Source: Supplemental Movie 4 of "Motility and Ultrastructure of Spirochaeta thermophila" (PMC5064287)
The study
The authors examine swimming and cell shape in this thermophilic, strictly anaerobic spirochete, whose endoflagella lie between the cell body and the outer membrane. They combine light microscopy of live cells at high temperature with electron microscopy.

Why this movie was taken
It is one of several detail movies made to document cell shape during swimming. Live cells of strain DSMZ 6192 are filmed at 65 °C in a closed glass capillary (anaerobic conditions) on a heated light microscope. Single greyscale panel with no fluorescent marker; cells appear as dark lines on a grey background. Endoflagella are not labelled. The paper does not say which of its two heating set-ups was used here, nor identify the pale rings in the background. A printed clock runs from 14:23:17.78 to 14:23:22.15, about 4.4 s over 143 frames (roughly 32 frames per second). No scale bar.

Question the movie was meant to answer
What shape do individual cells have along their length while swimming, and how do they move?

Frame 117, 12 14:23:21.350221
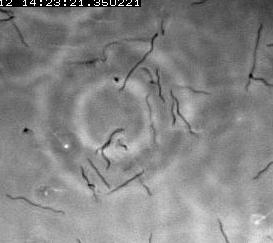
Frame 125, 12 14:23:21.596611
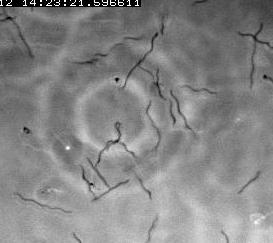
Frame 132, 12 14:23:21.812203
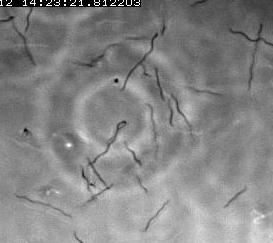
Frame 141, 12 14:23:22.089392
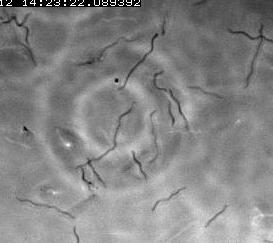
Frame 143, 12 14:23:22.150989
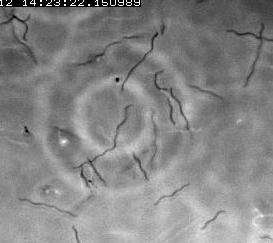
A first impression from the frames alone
The hairpin loop alternates between open ring and narrow rod, enlarges, and opens from the short-arm side. Seen: the loop is small and open at 125-126, larger at 130, narrower at 132 and wide on a short stalk at 134. By 138 it is replaced by one strand with angular corners. Notes taken at finer sampling record a further narrowing before release. Inference: the loop probably turns about the stalk, seen alternately face-on and edge-on, while the short arm unwinds and feeds the loop. If so, the loop works as a visible rotation gauge for body torque, and its growth reports unwinding. The loop could instead be opening and closing in one plane.

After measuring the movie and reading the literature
A folded spirochete's end loop flickers, then opens
In one folded cell of a heat-loving spirochete, the loop at the bend looks by turns like an open ring and a thin rod before the cell springs open; a small loop turning in depth is the likeliest reason, but the flicker is irregular and too coarsely filmed to measure rotation.

The test that would settle this, depth or high-speed imaging of the loop, cannot be run on this movie. The darkness test that could be run came out mixed.

Spirochaeta thermophila swims with flagella hidden beneath its outer membrane, and its thin body can fold sharply. One cell folds at about frame 108, lies as a doubled strand at 117-124, then carries a small loop at its bend until it springs open at frame 137.

The observation is sound for this one cell. Loop area is zero at 127-128 and 135, 19-23 px2 at 129-131 and 134, and intermediate at 132-133, with the same pattern over thresholds 10-18. The loop enlarges in one step between 126 and 129. The short-arm distance falls in steps, not steadily.

Does the loop turn, or open and close? Open rings hold 27.0 units of darkness. Of three fully closed frames, two (128 and 135) hold as much, at 27.3 and 26.3, as expected of a ring seen edge-on; one (127) holds only 20.9, close to the earlier plain hairpins at 19.3. Single-strand darkness also drifts from 108 to 48 per px, as large as the effect, so this is support and not proof. A tight twist of the loop would give the same sum.

A second cell in Movie 1 also alternates between ring and rod, with similar total darkness at 338 and 342 and different rod directions at 336 and 342. Against this, rod 336 is longer than the ring, rod 350 is much fainter, and segmentation failed in 12 of 19 frames. The count is two cells in one recording, since Movies 1, 4 and 5 are crops of the same film.

The larger claims are not supported. Three closures with gaps of about 5 and 2.5 frames show no periodicity, though the power is low. Leptospira, a relative, is reported to rotate at 50-100 Hz, beyond what 32 frames per second can follow, so the flicker cannot serve as a rotation gauge here. Loop area did not rise as the short arm shortened from 131 to 134; the growth step itself could not be tested.

The source paper reports 180-degree bends and knot-like structures and shows this very event in Movie 5. What remains new is the ring-to-rod alternation and the release by the short arm. Twisted loops that resolve are known in cyanobacteria. Ten searches of open titles and abstracts found no spirochete case, which is a limited search. Motor torque as the cause is untested.

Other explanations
1. The loop opens and closes in one plane (about 20%). For: irregular changes; rod 127 holds less darkness; second-cell rod 336 is longer than its ring. Against: rods 128 and 135, and second-cell rod 342, show no drop in darkness, and rod 342 is no longer than its ring by more than 0.5 px. In the main cell rod length cannot decide: the two readings differ by only 2-3 px (inference). 2. The loop twists into a tight plectoneme and reopens (about 17%). For: it would also conserve darkness and could be torque-driven. Against: it needs twisting and reopening within frames 134-136; strand crossings are unresolved, so it is untested. 3. Another cell or the pale ring makes the loop (under 3%). Against: it moves with the cell, survives temporal-median background removal, and a second loop occurs elsewhere. Within the main reading, regular spin of a rigid loop about its stalk is unlikely (under 10%): irregular gaps, and by eye the loop stays on the right of the stalk at 129-133.

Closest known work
Nearest: PMC5064287 (opened), same organism and same recording: it reports 180-degree bending and knot-like structures. Left as new: only the ring-to-rod alternation (2 cells) and release by the short arm (1 cell). PMC12286601 (opened, passages): gliding filamentous cyanobacteria buckle, the loop twists on itself into a plectoneme, and this can later resolve; similar geometry, but multicellular, mostly over 400 um long, and gliding. PMC7225975 (opened, passages): spirochete review; says motors turning in the same direction should leave the body unrotated or twisted, and that the spirochete body is not flexible enough to be buckled in free swimming, which contrasts with this species. PMC8837006 (opened, passage): Leptospira about 100 Hz body rotation and 50 Hz end gyration. Search results only, not opened: PMC11178357 (self-buckling cyanobacteria) and PMC8960877 (filopodia that twist and buckle).

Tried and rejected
Periodicity of loop area: none found, low power, no positive control. Loop growth matching stalk loss: not seen from 131 to 134, not measurable from 126 to 129. Rod length in the main cell: not decisive. Automatic search of 402 frames of Movie 1 for small holes: 14 tracks, including the known loop as positive control (269,125; frames 388-393); viewed candidates were mostly crossings or debris, plus one second looped cell. Absence elsewhere is weak evidence, because the search needs an enclosed hole. Movie 5 as a repeat: rejected, same recording. Micrometre scale: not attempted. Length of the cell by path tracing (81-85 px) was confounded by a crossing cell after unfolding and is not used.

